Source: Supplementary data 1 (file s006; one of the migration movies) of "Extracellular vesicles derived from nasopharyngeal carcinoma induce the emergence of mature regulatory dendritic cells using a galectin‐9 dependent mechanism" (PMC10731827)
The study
The authors make dendritic cells from human blood monocytes and test how small extracellular vesicles from a nasopharyngeal carcinoma xenograft (C15) affect their phenotype, function and migration.

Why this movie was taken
It is part of a chemoattraction assay. Dye-labelled dendritic cells sit in collagen I in the channel of a chemotaxis slide between two side chambers; C15 vesicles (5 µg/mL) were added only to the right chamber. Three cell types were filmed: mature (DiO), tolerogenic control made with dexamethasone and vitamin D3 (DiD, far-red), and vesicle-exposed during culture (DiI). The file does not say which is shown; the red colour fits DiI, or DiD displayed in red. Red is a membrane dye marking cells, not an activity reporter. Thin coloured lines are Imaris tracking overlays; the colour bar at lower right is labelled Time (violet early, red late). Single panel, about one frame per 5 min, 0 to about 4 h. Scale bar 300 µm.

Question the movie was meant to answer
Do these cells move in the vesicle gradient and, if so, how far and in which direction?

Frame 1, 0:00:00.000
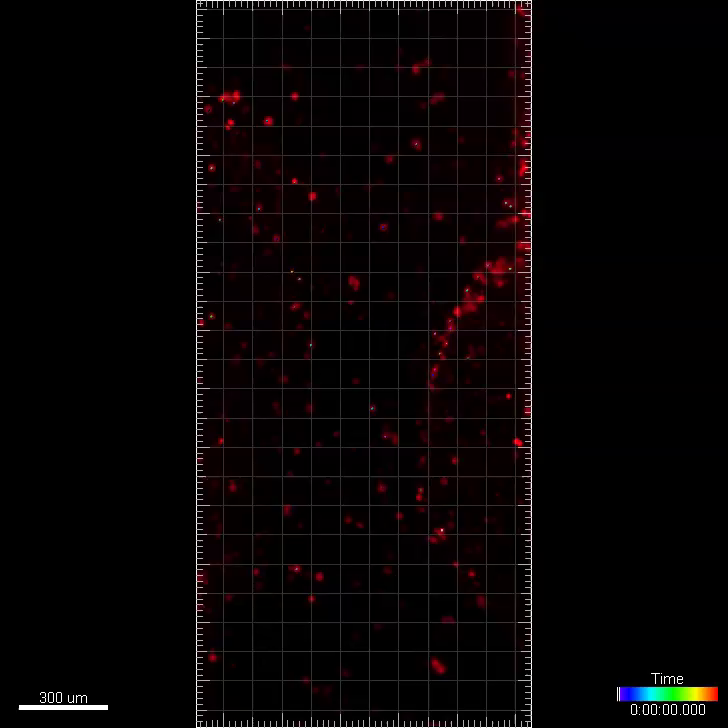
Monocyte-derived dendritic cells are embedded in a collagen I gel that bridges two reservoirs, and only one of these holds tumour vesicles. In other 3D gels, dendritic cells crawl in an amoeboid way: actin pushes the front through fibre gaps, myosin squeezes the rear forward, and chemoattractant receptors bias the front toward the richer side. Mature cells classically follow CCR7 ligands, and some tolerogenic preparations also migrate well toward lymphoid chemokines (PMC3674980). The assay asks whether C15 vesicles, or factors they carry or release, supply such a cue. Vesicles about 100 nm wide diffuse slowly, so their gradient probably starts steep near their own chamber.

The membrane dye marks where cells are, not whether they are activated, and it leaves open which dendritic cell type this is. At time zero most cells are compact and roughly round, scattered singly or in small clumps, with no clear polarity at this resolution. Dim, blurred cells probably lie deeper in the gel. A dense arc of cells already sits toward the vesicle side; its sharp curve, continuing as a faint line, suggests a gel edge or trapped interface that collected cells during loading. Without earlier frames, this crowding cannot count as attraction; only displacement from here can.

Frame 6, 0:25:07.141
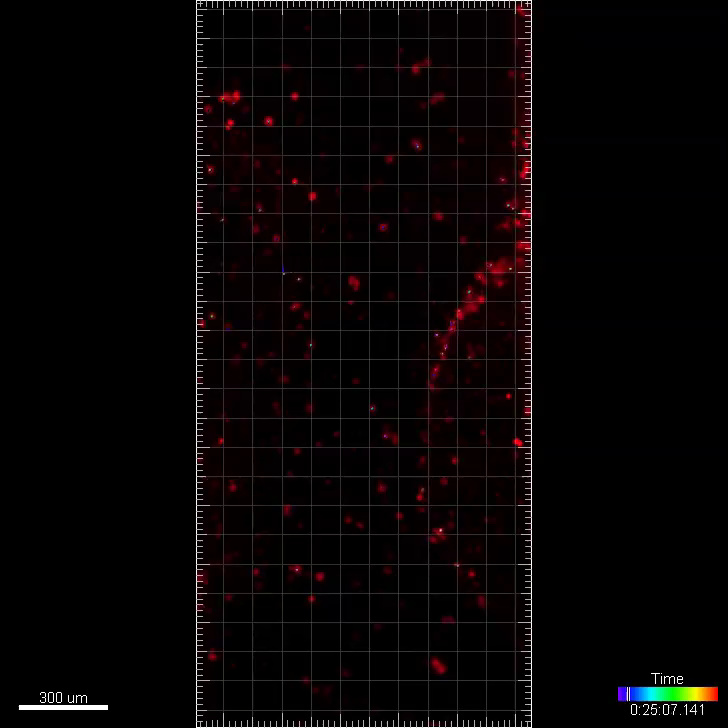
Most dendritic cells are not yet migrating: over 25 minutes they stay compact and keep their places. Amoeboid dendritic cells in other collagen gels cover several micrometres per minute, so these cells are probably unpolarised, poorly anchored in the matrix, or not yet reached by enough cue. Stationary cells in much of the field also argue against whole-field drift.

The main exception is the crowded arc and the cells just beyond it, where several tracked cells edge about 5–15 µm toward the vesicle side. They could be early responders to a locally steep gradient, but their shifts are small and similar in direction, so local gel settling or slippage could carry them passively.

In the half away from the vesicles, one small, faint tracked object wanders, turns and ends about 30 µm farther from the source. If it is a cell, this is undirected searching rather than attraction. Directional migration is not yet established.

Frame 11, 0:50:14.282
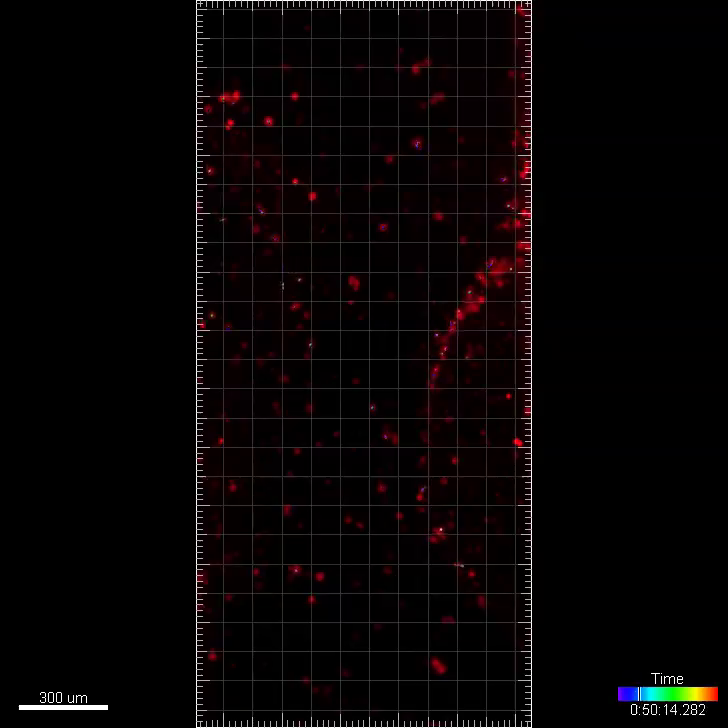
Most dendritic cells still show no productive migration: over another 25 minutes they remain compact and keep their places, and the crowded arc does not advance toward the vesicles. This weakens the idea that its earlier small shifts were the start of an attraction response; passive settling that has largely stopped fits at least as well.

Movement is confined to a few cells and lacks a common direction. The small, faint object in the half away from the source travels another 35–40 µm, about 1.5 µm per minute, but along the channel, roughly perpendicular to the expected gradient. If it is a cell, its motility machinery works without visible steering by the vesicles. One cell at the upper end of the arc shifts about 20 µm, also mainly along the channel. A few others shift 10 µm or less: one beyond the lower arc edges toward the source, while another near the arc slips slightly away.

The stationary majority may lack polarity or traction in collagen, or the cue may not have reached them; the dye cannot distinguish these explanations.

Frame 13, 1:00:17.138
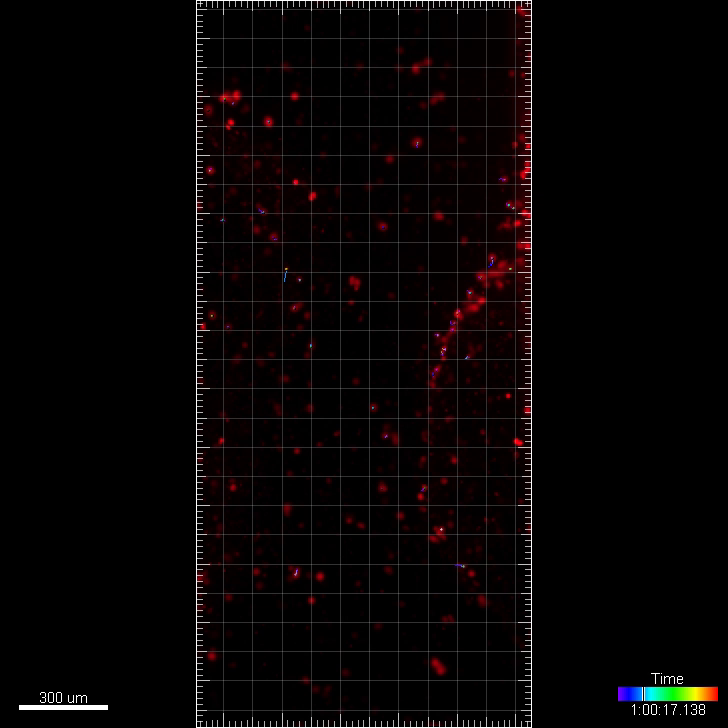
The dendritic cell population still shows no migration toward the vesicles: over these 10 minutes most cells stay compact and in place, and the crowded arc does not advance. One cell at the upper part of the arc shifts about 15 µm, but mostly along the channel. A clearly labelled cell in the lower far half also moves 15–20 µm along the channel and stretches in that direction, the first sign of polarised crawling by an unambiguous cell. Another, well below the arc, edges only 5–10 µm toward the source, within the range of small local wobble. Neighbours that hold still argue that these cells are moving within the gel rather than being carried with it.

The small, faint object in the half away from the source makes the largest move, roughly 45 µm along the channel, or 4–5 µm per minute. That speed is plausible for an amoeboid dendritic cell, and it appears to double back toward where it came from, which fits unsteered searching. Its weak dye signal means drifting debris or a mislinked track remains possible.

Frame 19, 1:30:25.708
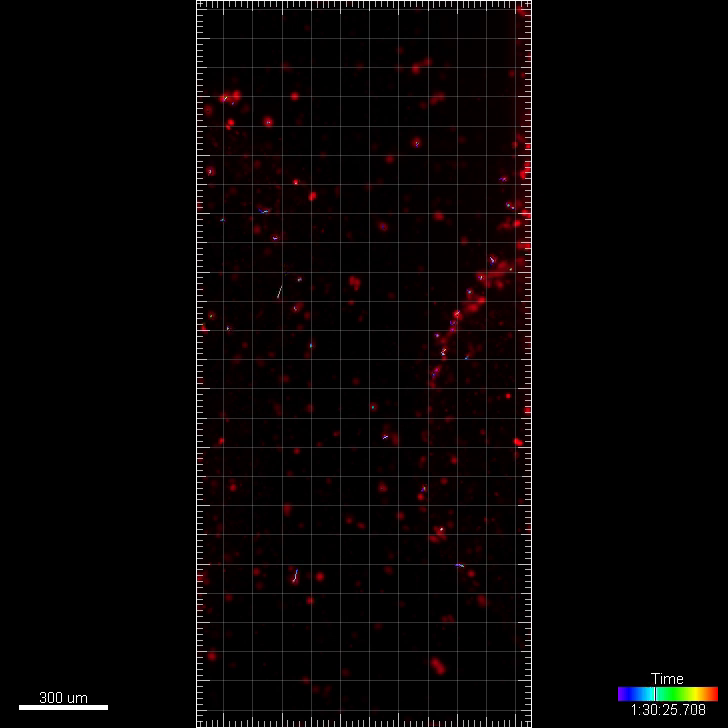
The dendritic cell population remains non-migratory after 90 minutes: most cells stay compact and in place, and the crowded arc does not advance. By a rough estimate, 100 nm vesicles diffuse only about 200 µm in this time. Distant cells may therefore still lack the cue, unless it is a small soluble factor. Cells closest to the vesicle side should have met some by now, so their stillness points instead toward poor motility or no response.

The few movers share no heading. The small, faint object travels roughly 100 µm along the channel and 30 µm away from the source. It lingers first, then covers most of that distance in the last 10 minutes or so, strengthening the case for unsteered searching or drift. A better-labelled cell in the lower half, also far from the source, shifts about 20 µm along the channel, so at least one clear cell can move in this collagen. Another faint cell edges 10–15 µm toward the vesicles, too little to show attraction.

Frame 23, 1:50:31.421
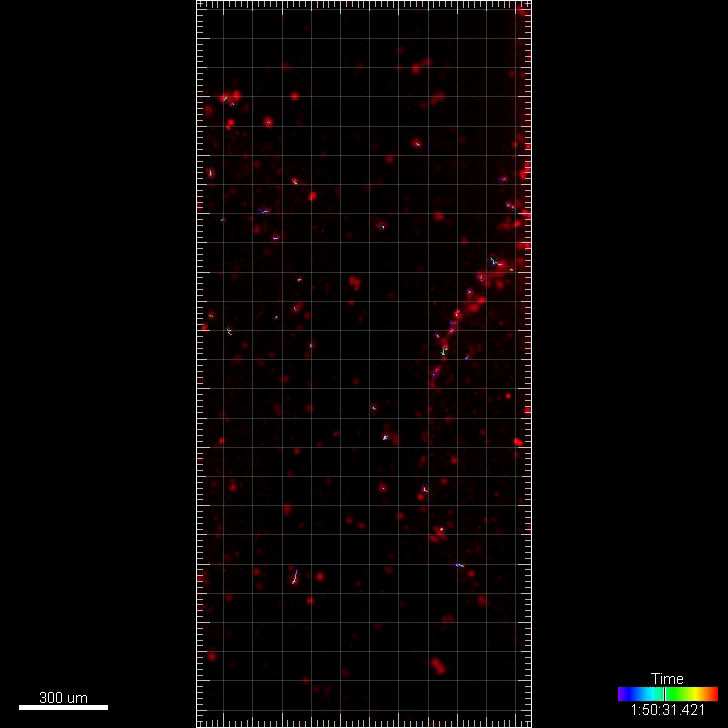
Dendritic cells still show no collective attraction by 110 minutes: most stay compact and in place, and the arc as a whole does not advance. One tracked cell at the arc's upper end is the first plausible exception. It barely changes position at first, then moves about 30–40 µm toward the vesicle side in the last 10 minutes, while its signal fades from the place it left. That burst would fit a cell that polarised and gained traction, perhaps steered by the cue. However, nearby cells do not follow it, and it heads into a brighter neighbour, so in such crowding a track jump is not excluded.

Far from the source, the small, faint object travels another 65–70 µm along the channel, about 3–4 µm per minute. It now holds one heading for roughly half an hour, so persistent migration or slow drift fits better than the aimless searching suggested earlier; either way it is not approaching the source. Another weakly labelled cell nearby shifts about 15 µm, also mainly along the channel, and the better-labelled mover in the lower half has slowed. Motility remains sporadic, with little evidence of steering.

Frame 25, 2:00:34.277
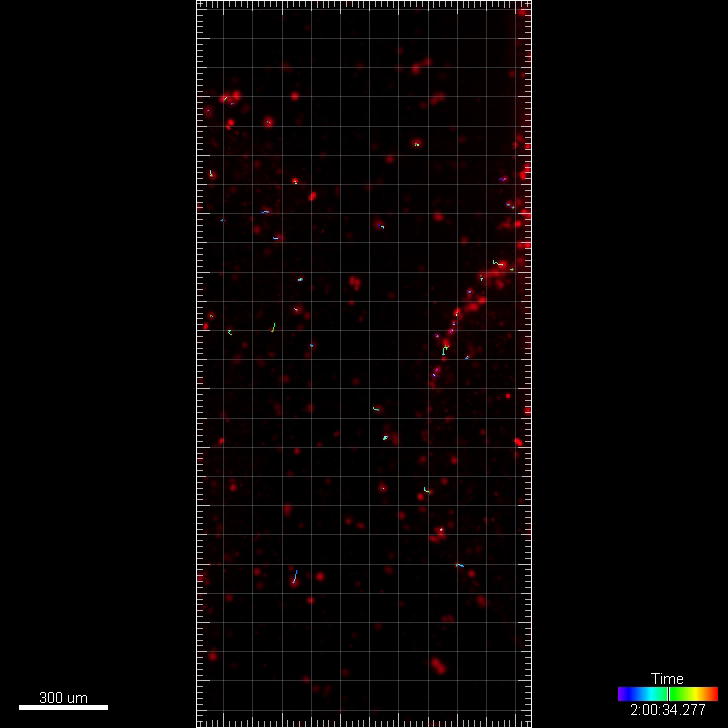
Most dendritic cells still do not migrate, and the crowded arc does not advance in these 10 minutes. The cell at its upper end, which had made a burst toward the vesicles, goes no farther: its former place is now empty, and one brighter body sits where its neighbour was. The two cells have probably come to touch or overlap, so the move looks more like a short step onto a neighbour than the start of a sustained run up a gradient.

Small movements lean slightly toward the source. A cell in the middle of the channel shifts about 15 µm that way, and two others, one in the far half and one below the arc, shift about 10 µm. A cell in the upper middle edges 5–10 µm the opposite way. Neighbours stay fixed, so these cells are probably shifting individually, but the counts are too small to separate a weak bias from chance.

In the far half, the small, faint object moves another 45 µm along the channel and about 15 µm away from the source. A small, dim labelled body is visible at the head of its track, where nothing lay before. This makes a real moving cell or labelled fragment more likely than a linking error.

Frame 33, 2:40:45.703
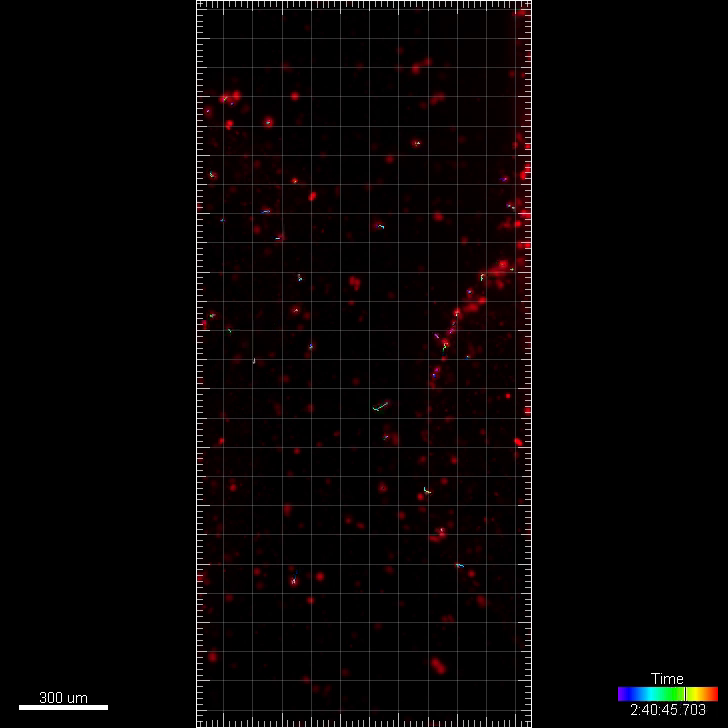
By 2 h 40 min a single mid-channel cell gives the clearest migration toward the vesicles so far, while the population still does not respond. This cell had already shifted about 15 µm that way. It pauses, then covers roughly 35–40 µm in about 10 minutes, diagonally toward the source and along the channel, and then nearly stops. At 3–4 µm per minute during the step, it moves at a plausible amoeboid speed, so it probably has the crawling machinery but polarises and gains traction in the collagen only intermittently. Neighbours hold their places, which argues against gel drift, but one cell cannot show that the cue steers it.

The arc does not advance. The cell that had stepped toward the source at its upper end now makes no further headway: its trail shortens, but the bright body it joined stays in place. In the far half, the small, faint object continues about 110 µm along the channel and 60 µm away from the source, about 3 µm per minute. It keeps a steady heading, as a persistently crawling cell or a drifting fragment would, but its path leads away from the vesicles.

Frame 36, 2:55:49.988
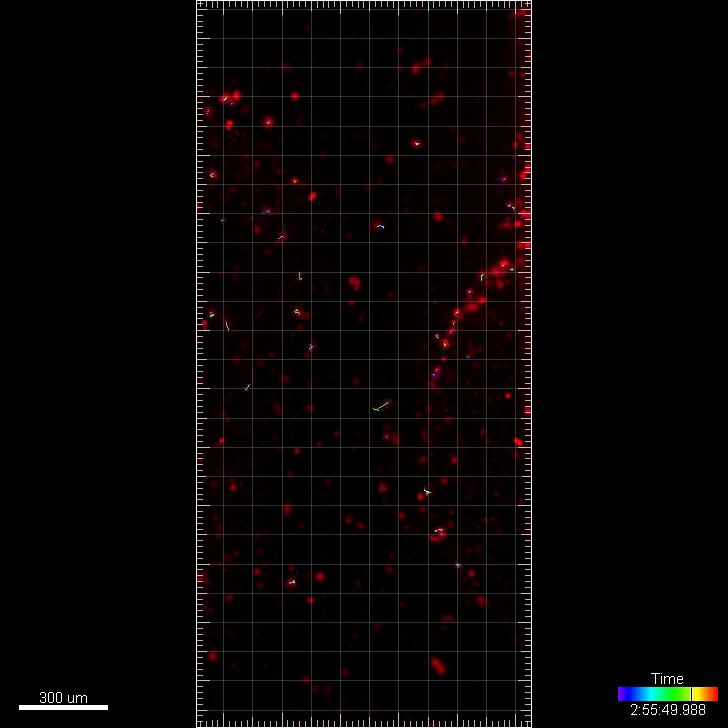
The best candidate for attraction does not keep going: the mid-channel cell holds its place for these 15 minutes, with only about 10 µm of wobble at most. Its earlier advance now looks more like a short burst of motility than sustained chemotaxis.

Most dendritic cells and the arc also stay put. By the same rough estimate, vesicles could have diffused about 300 µm by now, so if the chamber lies close to that edge, much of the arc should have met some. Delayed arrival therefore explains its stillness less well than poor motility or no response.

Small shifts still disagree: one cell in the far half edges about 10 µm toward the source, while two lower cells shift 5–10 µm away. Two faint far-half objects move in opposite directions along the channel. One covers about 90 µm, more than half in the last five minutes, and the other about 30 µm, mostly at the end. Opposite headings argue against one shared drift, but without clear cell bodies, mislinking remains possible.

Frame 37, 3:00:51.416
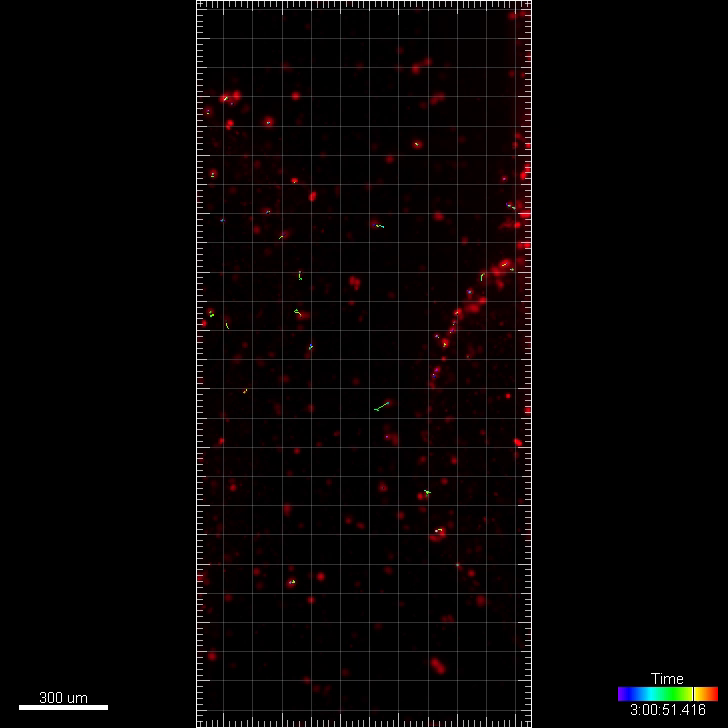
The dendritic cells remain essentially stationary at three hours. Over these five minutes the crowded arc does not advance, and most scattered cells stay compact and in place. The mid-channel cell that moved earlier has not clearly resumed its advance, so its burst is now followed by about half an hour without sustained progress. Steady chemotaxis would more likely have produced repeated forward steps.

The small shifts still disagree. One clear cell in the far half edges about 10 µm toward the source and along the channel and now lies against a neighbour that has not moved, so it has probably crawled into contact rather than been carried with the gel. A cell in the upper middle goes 10–15 µm the other way. A faint far-half track shifts only about 15 µm, mainly along the channel, which adds little evidence of steering. The interval is too short to prove a lack of response, but it continues the pattern of rare, intermittent motility. Probably few cells are polarised and gripping the collagen well enough to crawl.

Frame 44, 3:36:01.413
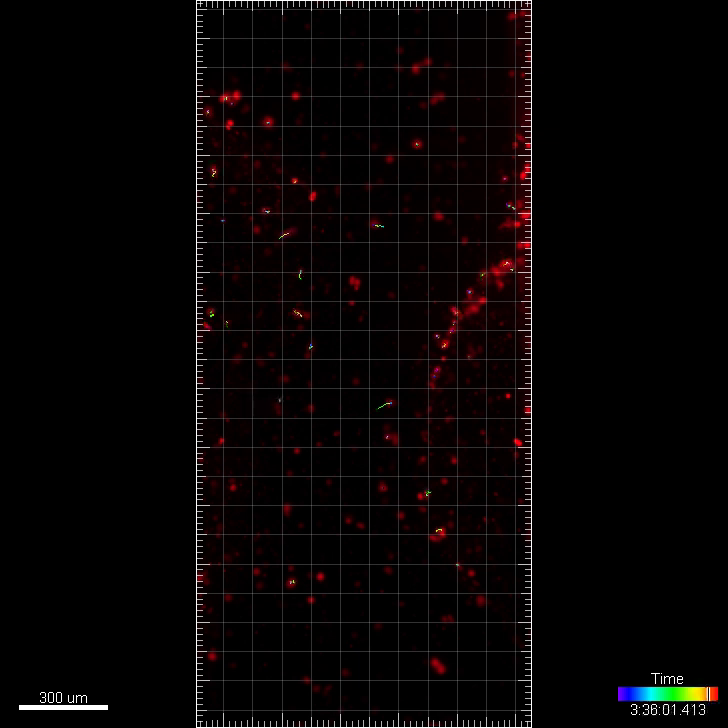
The dendritic cells still do not migrate as a population by 3 h 36 min, although one cell in the far half reaches toward the vesicles. It stretches from about 33 to 50 µm long, diagonally toward the source and along the channel, and its tracked point advances 20–25 µm, mostly between roughly 3:10 and 3:25. Its centre moves only about 15 µm, so the front has probably extended further than the rear has followed. This elongation is the clearest polarity any cell has shown on the way toward the source. Like the mid-channel cell's earlier burst, it could hint at a weak bias, but two cells are too few to exclude chance.

The mid-channel cell stays put; its shorter trail is older history dropping out, not a retreat. The arc does not advance, and one cell within it slips about 10 µm away from the vesicles.

The faint far-half object first drifts along the channel, then turns toward the source and ends roughly 120 µm away, with most of that distance covered in the last 15 minutes. It ends near a dim object already present there, so a tracking jump remains possible, and this is weak evidence for attraction.

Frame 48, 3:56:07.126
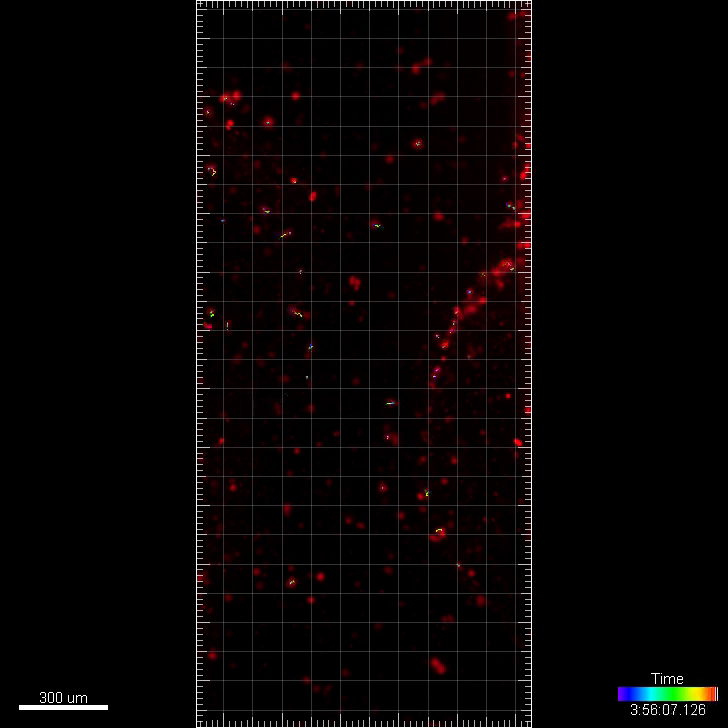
The dendritic cells finish nearly four hours without migrating toward the vesicles as a population: the arc has not advanced, and most scattered cells remain compact and in place. The far-half cell that had stretched toward the source does not build on it: it shortens from about 50 to 37 µm and its centre slips back about 10 µm, as if the front is being withdrawn. Another clear far-half cell pulls away from the neighbour it had been touching, 10–15 µm away from the source, while that neighbour stays put. The mid-channel cell holds still. These reversals weaken the hint of a bias toward the vesicles and better fit occasional probing with little net progress.

The faint far-half object travels about 90 µm toward the source and 80 µm along the channel. It moves mostly in the first 10 minutes, pauses, then turns along the channel. The dim object beside its starting point stays behind, so that was not the moving body. At 10 µm per minute or more in its fast phase, drift or mislinking is at least as likely as crawling, especially as it stops beside another dim object that was already there.

Poor polarity or traction probably limits most cells, but without a known attractant or a vesicle-free control, lack of response to the vesicles cannot be separated from poor motility.

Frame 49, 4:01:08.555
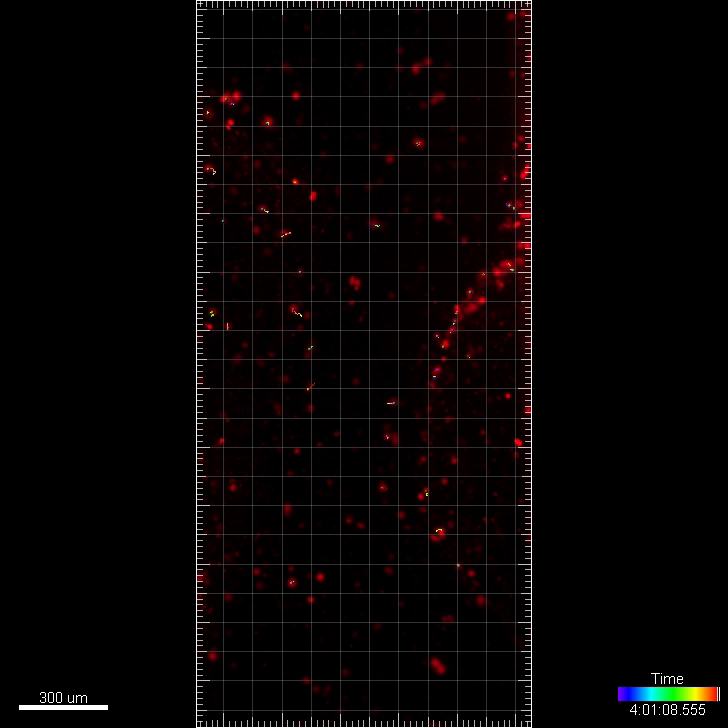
The dendritic cells end the recording still not migrating toward the vesicles. The crowded arc and the mid-channel cell hold their places to within tracking wobble, roughly 5–10 µm. The far-half cell that had stretched toward the source is now compact again, about 32 µm long, with its centre another 10 µm back, so its extension ended in withdrawal rather than a completed step. The cell that had touched a neighbour now lies clear of it. Five minutes is too short to test a response, but this extends a four-hour pattern of isolated bursts without sustained, shared forward movement.

A faint far-half track also gains a late segment of about 30 µm, lying diagonally across the channel. It crosses a dim body that has sat there for much of the movie, so mislinking is at least as likely as a fast-moving cell, and it says little about attraction.

Most cells are probably weakly polarised or gripping the collagen poorly. The movie therefore gives no convincing evidence of vesicle-directed migration in this cell type, but cannot by itself show that these cells are unable to sense the vesicles.

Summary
Dendritic cells crawl through collagen by polarising, pushing actin into fibre gaps and contracting the rear; receptors for an external cue can bias that crawling. Here a vesicle gradient should form slowly from one chamber, but the membrane dye reports cell position only, not activation or gradient shape.

From 0 to 4 h most cells stayed compact and in place. The crowded arc, present from the start, held cells that edged at most 5–15 µm toward the vesicles by 25 min, possibly by settling, and then did not advance as a group. A few cells moved in bursts. One mid-channel cell ended about 70 µm nearer the source, with its main step of 35–40 µm at about 2:20–2:30 and only slow creep afterwards. A cell at the arc's upper end moved along the channel, then at about 1:45 stepped toward the source into a neighbour. A far-half cell stretched toward the source at about 3:10–3:25, then rounded up again and kept only about 20 µm. Others moved along the channel or away. Motility was therefore rare and intermittent, probably because most cells lacked polarity or traction. One small, dim object travelled about 400 µm along the channel and 160 µm away from the source in 3 h; a body lies at its track head, but it may be a fragment rather than a cell, and its later track is unreliable. The picture refreshes fully only about once an hour, so cell bodies can be shown moving later than they did.

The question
The movie answers this partly. It shows clearly that most of these cells barely move: the 0:00, 1:00, 2:00, 3:00 and 4:01 frames have nearly the same cell layout and no advancing arc. The clear movers net roughly 20–70 µm in four hours, without a common direction. The mid-channel cell goes toward the vesicles (compare 0:00, 2:00 and 3:00), an upper mid-channel cell goes about 35 µm away, and a lower far-half cell moves about 50 µm mainly along the channel. I see no convincing attraction, but a weak bias cannot be excluded. In two other movies of the same set, dye-labelled cells rearrange widely within an hour and tracked cells wander for 100 µm or more. Crawling is therefore possible in this kind of assay, and the stillness here more likely reflects these cells or this gel. The cell type is unstated, and without vesicle-free and known-attractant controls the cause remains open.

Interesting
1. Motility varies between neighbours: the mid-channel cell advances while nearby cells stay put. A minority may polarise or grip collagen better. I am fairly sure of the difference, unsure of its cause. Test by imaging F-actin and myosin at higher magnification, with CCL19 for mature cells as a positive control.

2. Some far-half cells make excursions and return. One crawls against a neighbour by 3:00 and is back near its starting place by 4:01, while that neighbour never moves; another stretches to about 50 µm and rounds up. This fits cells probing the matrix or each other better than gel or fluid movement. I am fairly confident of the reversals, less so of their purpose. Test with beads embedded in the collagen and faster, higher-magnification imaging of the fronts.

3. The arc persists for four hours with little dispersal. Cells may be trapped at a gel boundary or held by adhesion to one another; the upper cell that ends on its neighbour would fit adhesion. I am confident the arc persists, but the mechanism is a guess. Test with collagen reflection imaging, viability dye, adhesion blocking and repeated loading without vesicles.

